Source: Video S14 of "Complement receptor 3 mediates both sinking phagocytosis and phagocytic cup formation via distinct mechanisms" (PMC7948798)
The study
The authors put opsonized human red blood cells onto resident peritoneal macrophages from wild-type or knockout mice and film single encounters by spinning disk confocal microscopy, to test what Fc receptors, complement receptors and their signalling partners do in particle uptake.

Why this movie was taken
It belongs to the experiments on macrophages from Tyrobp-/- mice, which lack the adaptor protein DAP12. The red blood cells carry IgM (not recognized by Fc-gamma receptors) and complement C3b/iC3b. Green is Alexa Fluor 488 anti-F4/80 antibody, marking the macrophage and its membrane. Red is pHrodo Red loaded into the red blood cell cytosol; it brightens as pH falls and is lost if the cell lyses. There is one panel, with both channels merged. Z-stacks were typically taken every 15 s at 37 °C. The full legend was not available, so whether this is a single optical section or a projection, the field size and the total duration are unsure; no clock or scale bar is visible in the first and last frames.

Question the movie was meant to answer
What happens when a macrophage without DAP12 meets complement-opsonized red blood cells, and what do its membrane and the red blood cells do during contact?

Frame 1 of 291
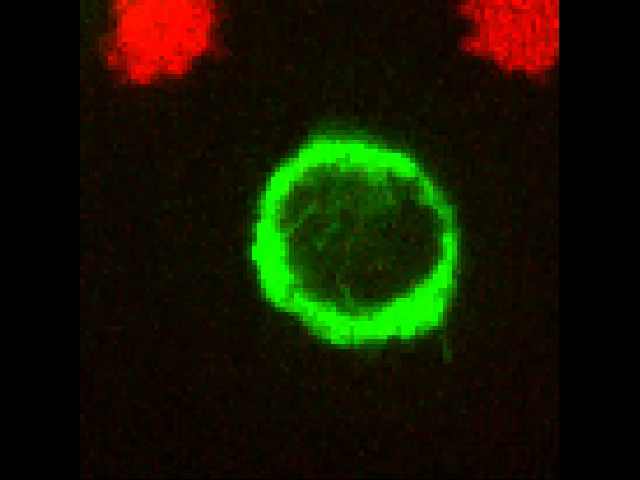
A resident peritoneal macrophage lacking DAP12 is about to meet complement-coated prey, but has not yet touched it. The red blood cells carry IgM, which Fc-gamma receptors cannot read, plus C3b/iC3b, so recognition should fall mainly to complement receptor 3, the integrin CD11b/CD18. From other work, iC3b-bound CR3 clusters, couples to actin through talin, and draws the membrane around the particle, which then passes into an acidifying phagosome. CR3 has no ITAM of its own. DAP12 carries one, and in other leukocytes it links integrins to the kinase Syk, so this knockout asks whether capture, engulfment or both need that link.

At present the macrophage is rounded and apparently unstimulated. F4/80 outlines its surface as a closed ring around a dim interior, as expected of an optical section. The rim is uneven in thickness, probably because ruffles and folds stack membrane there, and a fine process projects from one side, perhaps a filopodium or retraction fibre. No cup has formed. Two red blood cells lie clear of the macrophage and retain pHrodo, so they have not lysed; their signal is the baseline for any later acidification. No pHrodo-filled body lies inside the macrophage in this view, so any later internal signal should mark new uptake.

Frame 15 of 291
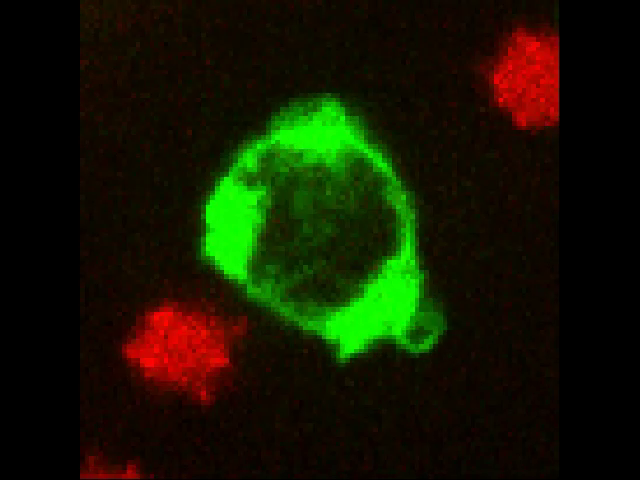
The macrophage has begun actively reshaping its surface before any visible capture, so lack of DAP12 does not prevent spontaneous membrane protrusion. Its uneven rim has gathered further into three thick, F4/80-rich regions separated by thin membrane. One began as a fine process and broadened while the nearest red blood cell was still well away, so contact in this view did not trigger it. These are probably ruffles built by Rac- and Arp2/3-driven actin, although actin is unlabelled. Ruffling may sample the surroundings and raise the chance that CR3 meets iC3b. A hollow, F4/80-lined loop beside one protrusion could be a curling ruffle, a macropinocytic cup or a bleb; it holds no pHrodo, so it is not red-cell uptake.

Meanwhile a spiky, probably crenated red blood cell has drifted close, and one of its points nearly reaches the macrophage. A narrow gap remains, with no cup or tether. It keeps its pHrodo, and the slight dimming shared with its distant neighbour argues against a contact response.

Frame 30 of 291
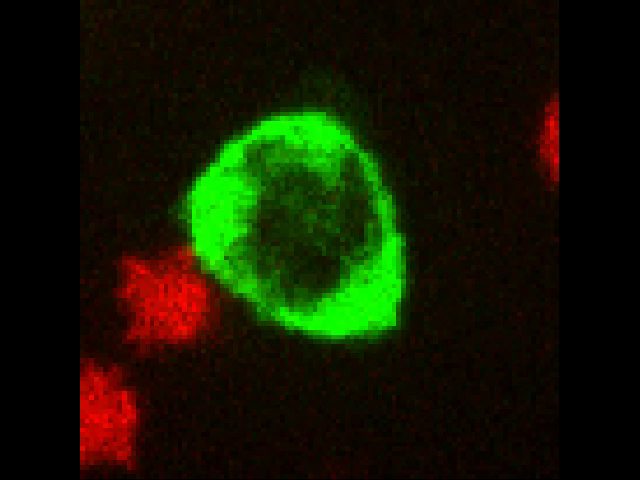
The macrophage and red blood cell have probably made first contact, through the tip of one red-cell spike beside a thick, F4/80-rich fold. The red cell comes within reach early, backs off slightly, then meets the surface a little past mid-interval and stays there in each later view. CR3 may now be engaging iC3b there, but touching edges do not prove binding, and F4/80 and pHrodo hardly overlap yet. No F4/80-labelled arms flank the red cell, so engulfment has not visibly begun. The neighbouring macrophage rim looks broader and more diffuse, perhaps from local folding or a tilted membrane; it is too slight to call a cup.

Elsewhere, the macrophage lost its hollow loop and sharp projections and became smoother. It probably retracted them, although movement out of the optical section is possible. The loop's disappearance favours a transient ruffle or bleb over a stable structure.

The touching red cell remains spiky and retains pHrodo, without the sustained brightening expected of acidification. A second red cell is drifting nearer.

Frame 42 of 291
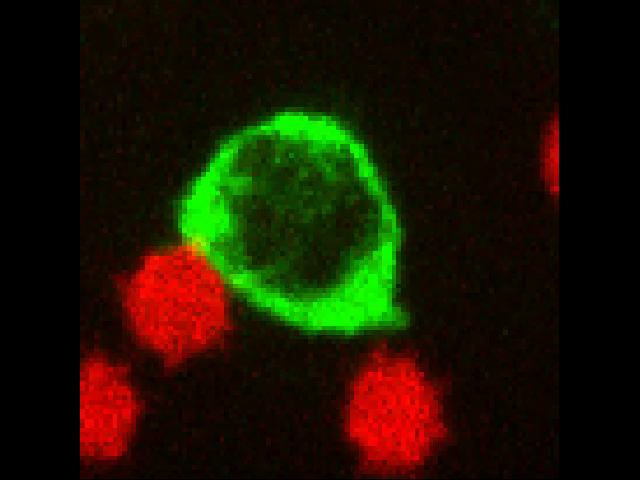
The macrophage is now probably holding the first red blood cell, which strengthens the earlier tentative reading of contact. The same spot beside the thick fold stays joined throughout, with F4/80 and pHrodo overlapping there, and contact broadens from one spike tip to a longer front along the rim. Multiple CR3–iC3b bonds could produce this spreading adhesion, so lack of DAP12 does not appear to block capture. Engulfment has not visibly begun: the rim stays nearly straight, no arms flank the prey, and the adjacent F4/80-rich fold shrinks rather than growing around it.

The red cell looks rounder, larger and brighter, but the untouched newcomer is similarly bright, so a change in its tilt or height explains this better than acidification.

The macrophage keeps probing elsewhere. A faint ruffle on the far side rises and disappears, while a small process grows from another thick fold. A third red cell then drifts close to that fold but remains separated by a gap.

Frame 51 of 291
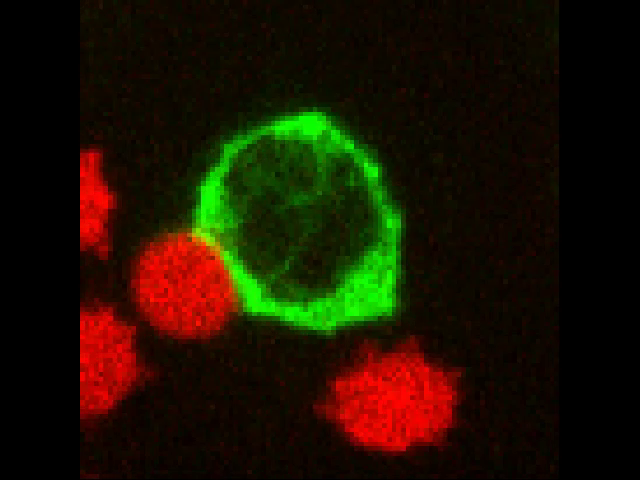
The captured red blood cell has changed shape at the contact, losing its spikes over the first part of this interval and becoming a smooth disc in section, probably a sphere. Its free neighbours stay crenated, so this looks like a local response to adhesion rather than to the medium. The earlier rounding was therefore probably the start of real remodelling, not just tilt. Macrophage pulling may be raising membrane tension, or the red cell may be swelling or losing membrane; I can't tell these apart here. It keeps its pHrodo without brightening, so it is neither lysed nor visibly acidified.

The DAP12-deficient macrophage now fits its rim closely against the prey over a broader, slightly concave front. An F4/80-rich shoulder builds at one end while the fold at the other thins, perhaps as actin and membrane are redistributed. The shoulder could be an early cup lip, but no arms wrap the prey. The process facing the third red cell has withdrawn, leaving that cell uncaptured.

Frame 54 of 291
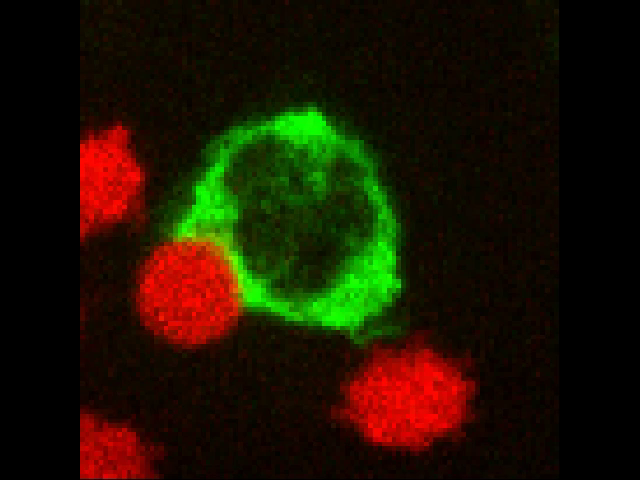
The DAP12-deficient macrophage has begun to engulf the captured red blood cell, forming a shallow phagocytic cup within a single imaging step, about 15 s. An F4/80-rich, wedge-shaped lip has pushed outward along the prey from the end where the old fold had been thinning, perhaps using membrane stored there. The shoulder seen earlier at the opposite end stays thick but does not extend, so it marks the cup's other edge and the advance is lopsided. The nearly straight contact has become a clear hollow holding roughly a third of the red cell's outline. The likely engine is Arp2/3-driven actin pushing the lip while new CR3–iC3b bonds zipper membrane onto the prey. Cup initiation therefore does not require DAP12. Other ITAM adaptors may substitute: the Fc receptor gamma chain is reported to support complement cups too (PMC8191298). CR3 may instead signal without one.

The red cell stays smooth and round, and its pHrodo does not brighten, as expected while the cup is open. Elsewhere, a thin, looped ruffle has sprouted toward the third red cell without clearly capturing it.

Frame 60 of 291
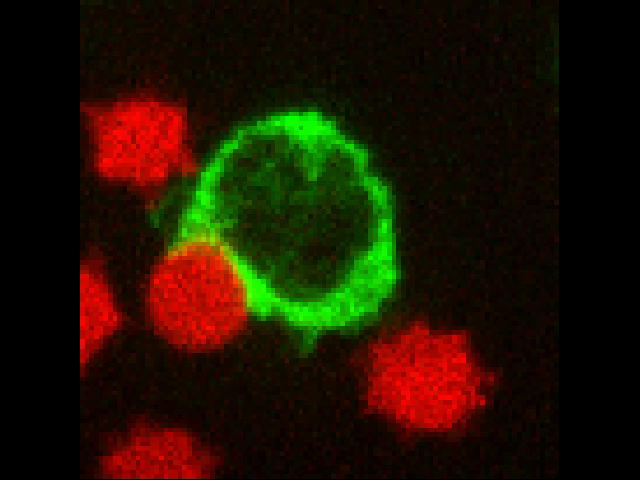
The DAP12-deficient macrophage is probably pulling on its prey as well as wrapping it. Midway through the interval the captured red blood cell is drawn into a blunt cone pointing into the cup, with F4/80-rich membrane thick on both flanks; by the end it is round again. A red cell's elastic membrane skeleton could rebound like this if the pull, probably actomyosin acting through CR3–iC3b bonds, eased. Squeezing by the cup rim, or a tilt of the cup through the section, could also explain it.

Engulfment advances only a little: the outer lip creeps further over the prey and the opposite edge stays thick, but more than half of the outline remains uncovered. pHrodo is retained and does not brighten, consistent with a cup still open.

A crenated red cell has now drifted in beside the cup and reaches the rim with one spike, next to a faint new F4/80-labelled process, so a second contact is possible. The looped ruffle facing the third red cell has withdrawn, and a short spike has sprouted nearby.

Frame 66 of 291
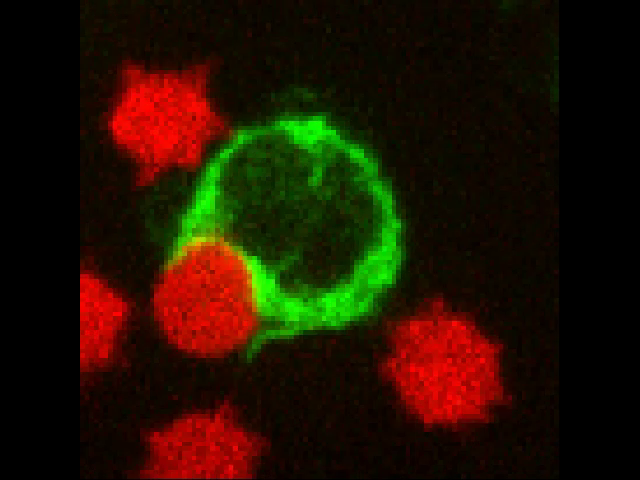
The DAP12-deficient macrophage keeps its cup and now extends membrane on the side of the prey that had been lagging. The short spike on its nearby rim first shrinks to a stub; then a thin F4/80-labelled process appears, running along the rim and ending beside the captured red blood cell. It flares away instead of hugging the prey, so it may be a ruffle that the cup could recruit as a second lip, not membrane already zippered on by CR3–iC3b bonds. The thick edge beside it reaches slightly further around, while the outer lip barely advances.

The red blood cell tapers mildly into the cup again, in keeping with renewed pulling or squeezing, but about half its outline stays free. Its pHrodo is retained without clear brightening, so engulfment is incomplete.

The neighbouring crenated red cell shifts along the rim, still spiky and meeting it only at a point, so any adhesion there is weak or passing. The faint process beneath it fades to a haze, and a faint ruffle rises nearby.

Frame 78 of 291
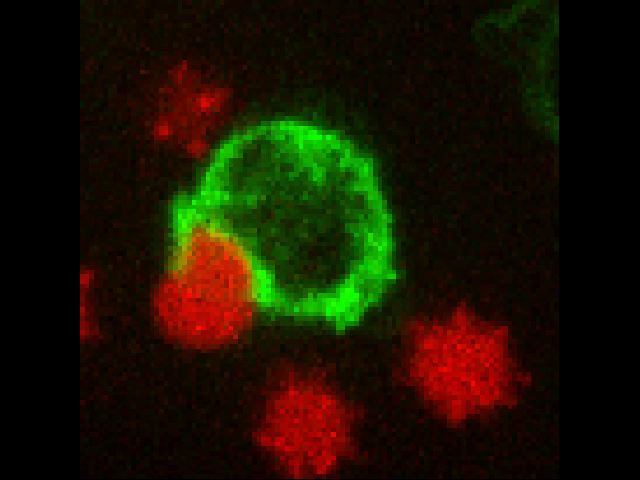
The DAP12-deficient macrophage is now squeezing its prey at the cup rim as well as advancing over it. The outer F4/80-rich lip lengthens and presses into the captured red blood cell. The enclosed part narrows to a cone early in the interval and stays so, while the free part remains round, with a notch at the lip by the end. This sustained, one-sided indentation favours local squeezing over tilt, although pulling may contribute. In Fc-receptor cups, actin and myosin II at the rim squeeze targets in a similar way; here they are unlabelled. About half the prey stays free, and pHrodo neither brightens nor leaks away.

The flaring process on the lagging side collapses early, so it was a transient ruffle rather than a second lip.

The neighbouring crenated red cell abruptly loses most of its pHrodo signal, but spots persist at its spikes. It has probably left the section; lysis should leave a more even ghost. A second, dimly F4/80-labelled cell, probably another macrophage, appears nearby.

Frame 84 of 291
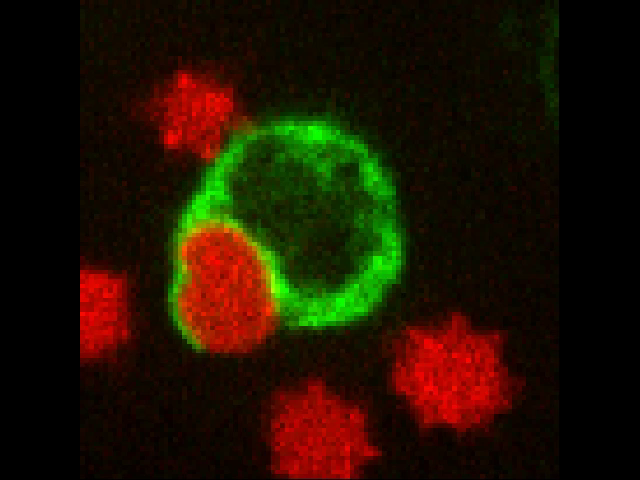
The DAP12-deficient macrophage has sped up engulfment, and the outer cup lip now sweeps around most of the captured red blood cell's exposed flank. This F4/80-labelled lip thins into a sheet that follows the prey closely, in keeping with actin-driven extension and CR3–iC3b zippering. The opposite edge thickens first but ends little further forward, so closure remains lopsided. Perhaps a quarter to a third of the outline is still uncovered in this view.

The red cell lengthens and its enclosed end changes from a cone to a broad dome, as if squeezing has shifted its contents deeper into the cup. An indentation remains on the outer flank, now behind the advancing lip; a contractile band may have stayed there while the lip moved on. Its modest brightening is shared with free red cells, so it does not show acidification.

The neighbouring crenated red cell regains its pHrodo signal, confirming that it had shifted out of section rather than lysed. The second macrophage has largely left view.

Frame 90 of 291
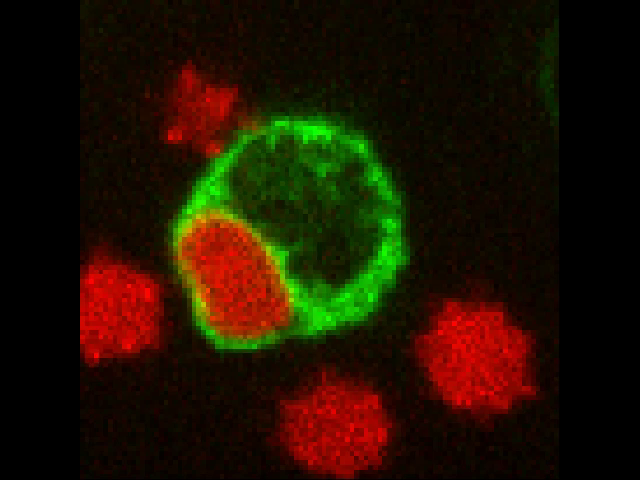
The DAP12-deficient macrophage has surrounded the captured red blood cell in this view, so the cup is closed or nearly so. The outer F4/80-labelled lip sweeps across the free end of the prey and then meets the thick opposite edge, which hardly advances; one lip therefore does most of the closing. Continued actin extension and CR3–iC3b zippering probably drive it, and neither appears to need DAP12 here. The join is still thin and faint, and the cup could be open above or below the section, so sealing and membrane scission remain unproven.

The red cell becomes a smooth, elongated capsule lying along the rim, and its flank indentation flattens as the lip completes its path. This fits squeezing that eases once the rim has passed. pHrodo is retained and does not brighten, so there is no sign of lysis or acidification yet; acidification usually follows sealing.

The neighbouring crenated red cell dims and shrinks again, probably shifting partly out of section.

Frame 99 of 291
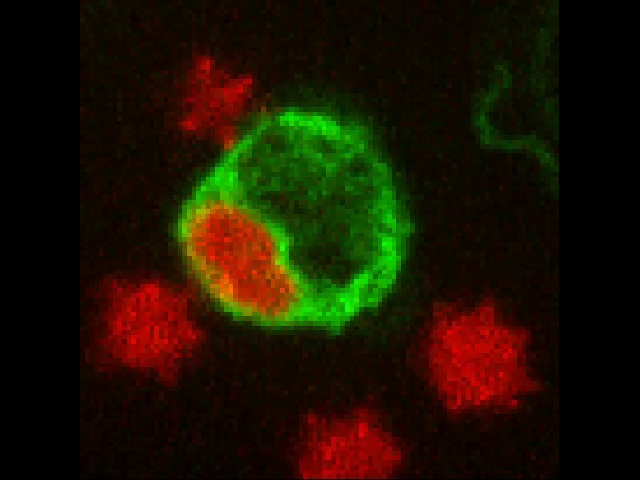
The DAP12-deficient macrophage has probably completed engulfment and is now drawing the red blood cell into its body. The thin join at the end of the prey fills in by mid-interval and becomes a continuous F4/80-rich border. The prey's bulge then flattens until the macrophage regains a nearly round outline. Cortical tension pulling the surface smooth, perhaps with actomyosin behind it, could produce this. It strengthens the case for closure, although a gap above or below the section, or a phagosome still joined to the surface membrane, cannot be excluded.

The red cell stays a capsule, then looks narrower and slightly waisted at the end. That may be compression, but the macrophage interior turns hazier in the same frame, so a shift in focal height is as likely. pHrodo is retained without clear brightening, so neither lysis nor acidification is evident.

Another free red cell drifts close to the rim outside the phagosome, without a cup forming. A neighbouring cell, probably the second macrophage, shows a faint, curved F4/80-labelled edge, perhaps a ruffle.

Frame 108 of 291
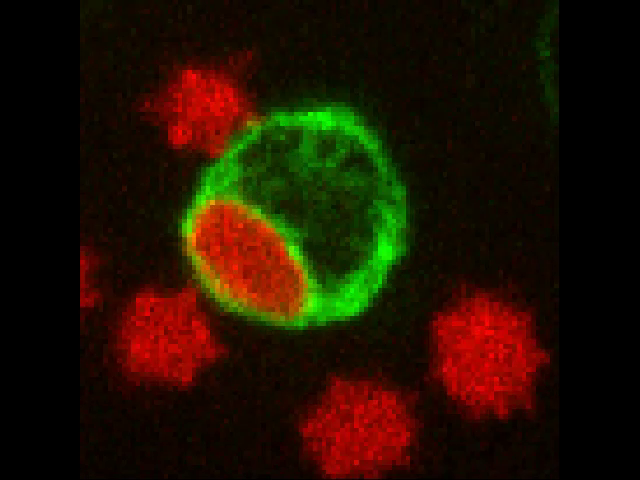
The DAP12-deficient macrophage now holds the red blood cell in a stable, smooth compartment just under its surface. An F4/80-labelled border encircles the prey throughout the interval, with no gap reopening, which supports completed engulfment. The inner border is probably former surface membrane carried in with its F4/80. On the outer side, phagosome and plasma membranes would lie too close to separate here, so scission remains unproven.

The waist in the prey vanishes early, leaving a smooth oval. Because the macrophage interior clears and free red cells look larger over the same period, a focal shift explains the waist better than lasting compression. The phagosome does not move clearly inward, and pHrodo is retained without brightening beyond that of free cells, so neither lysis nor obvious acidification has occurred.

The neighbouring crenated red cell comes back into section, still meeting the rim at spike tips with slight F4/80 overlap. It may be tethered, but no cup forms there or beside the other nearby red cell.

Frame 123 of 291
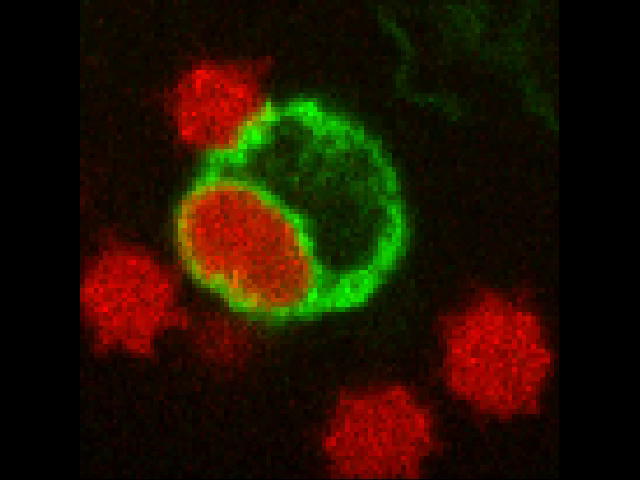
The DAP12-deficient macrophage has probably captured a second red blood cell and is starting a cup beneath it, while still holding the first. The neighbouring crenated cell, earlier touching only by spike tips, settles against a broader front. A small F4/80-labelled lip rises beside it from mid-interval, and by the end the rim is thick and hollowed to fit. Fresh CR3–iC3b bonds and local actin assembly could explain this, so the first meal has not exhausted receptors or membrane. The prey's contact side flattens, but the lip covers little of it, so engulfment is not assured.

The first red cell gradually broadens inside its F4/80-lined compartment, perhaps as compression eases, although rotation could look similar. A small F4/80-rich fold dents its outer edge late, perhaps from local contraction or membrane remodelling. pHrodo is retained without clear brightening, so acidification remains undetected.

The second macrophage re-enters, extending thin, wavering F4/80-labelled sheets, probably exploratory ruffles.

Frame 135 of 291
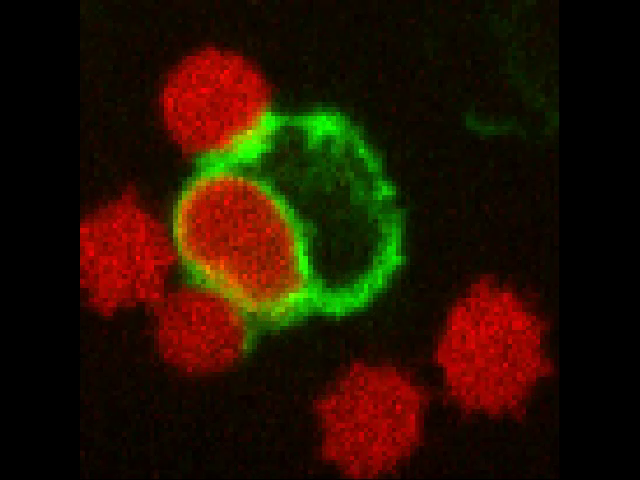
The DAP12-deficient macrophage is now engaging two more red blood cells at once while holding its first meal, so capture remains repeatable without DAP12. The second red cell settles against a broad, F4/80-rich front, then loses its spikes late in the interval and becomes a smooth disc. The first captured cell did the same, while free neighbours stay crenated, which strengthens the link between adhesion and smoothing. Its small lip does not advance, so engulfment is still shallow.

Another red cell, previously a faint blur below the first phagosome, comes into section. An F4/80-labelled process grows early from the adjoining rim and then follows its smooth flank, probably as an early lip guided by CR3–iC3b bonds. The enclosed first prey flattens on that side as the newcomer meets the rim, consistent with pressure or local contraction; the fold noted earlier there may have been the start of this encounter. Its pHrodo is retained without clear brightening, so acidification remains undetected.

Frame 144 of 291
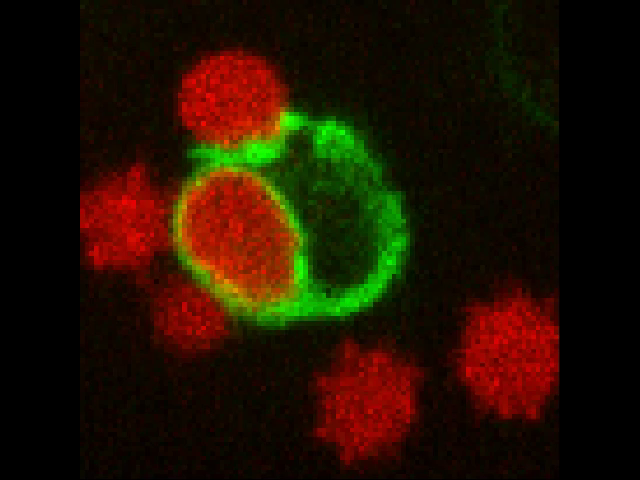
The DAP12-deficient macrophage is deepening its cup around the second red blood cell, so another shallow cup forms without DAP12. The nearly straight contact bends into a hollow that cradles the prey's underside. F4/80-rich membrane now rises at both ends: a thick lip hugs the side facing the macrophage body, while a thin process appears late on the other side, jutting past the first phagosome without yet curving around the prey. Actin-driven protrusion and CR3–iC3b zippering probably build both edges. The prey stays smooth and mostly uncovered.

The early lip beside the lower red cell disappears midway, as that cell dims and shrinks. Free cells shrink at the same moment, so a focal shift contributes, but they partly recover while the lip does not return. The lower cell still rests against the rim, so it may remain bound without a cup.

The first prey remains enclosed, its lower side still flattened, and its pHrodo is retained without clear brightening, so acidification is still undetected.

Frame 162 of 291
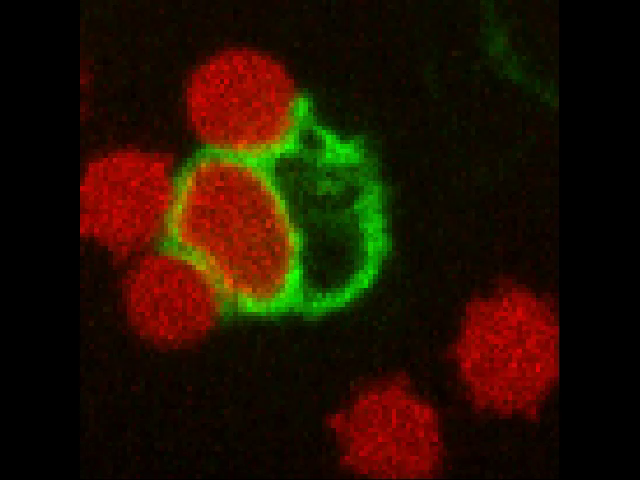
The DAP12-deficient macrophage now touches three red blood cells around its first phagosome, so an enclosed meal does not stop further contact. The second prey and the lower cell sit smooth against it. The crenated cell on the phagosome's outer side also meets the rim and partly rounds up by mid-interval, after a small F4/80-labelled spike rises briefly beside it, but it keeps some corners and no cup forms, so lasting adhesion is unproven. The lower cell regains its size and stays in place. F4/80-rich membrane wedges between these two cells, perhaps as adhesion through CR3–iC3b draws it along both surfaces. Free cells stay crenated, again linking smoothing to contact.

Around the second prey, the thin outer process is lost early, but the body-side lip lengthens late; most of that cell remains uncovered. A small, pHrodo-free gap persists at the lip's base, perhaps trapped fluid between folds or a macropinosome.

The lower cell sits in a hollow that dents the enclosed prey, probably through local pushing or contraction. That prey's pHrodo does not brighten, so acidification remains undetected.

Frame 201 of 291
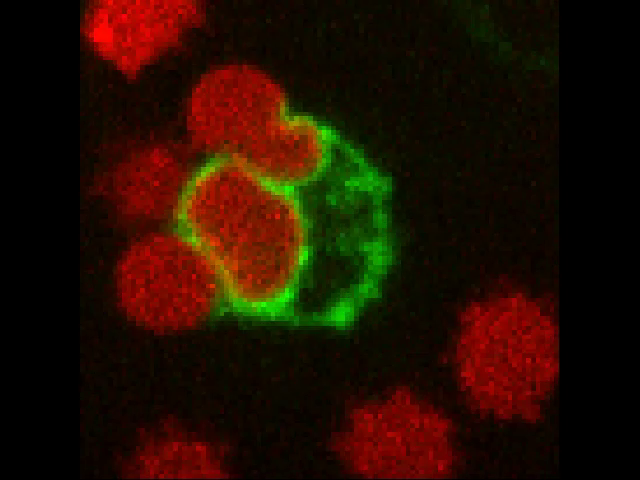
The DAP12-deficient macrophage switches from climbing the second red blood cell to drawing it into its body. The body-side F4/80-rich lip first stretches into a thin sheet up most of that flank. Once the prey starts bulging inward, in the second half of the interval, the sheet draws back until its edge sits in a notch. The prey ends as an hourglass, with about a quarter to a third of its section embedded beside the first phagosome and a round, mostly bare lobe outside. This resembles sinking phagocytosis, in which complement-coated red cells squeeze into hourglasses through a narrow opening and which is reported to increase without DAP12 or Syk (PMC8191298). Pull through CR3–iC3b bonds plus a contractile rim could do it, but neither actin nor myosin is labelled. The neck stays about half a red cell wide with pHrodo continuous across it, so the prey has not been severed.

The outer-side red cell dims, shrinks, looks spiky again and parts from the rim in this section. The lower cell stays attached. The enclosed prey's pHrodo still does not brighten, leaving acidification undetected.

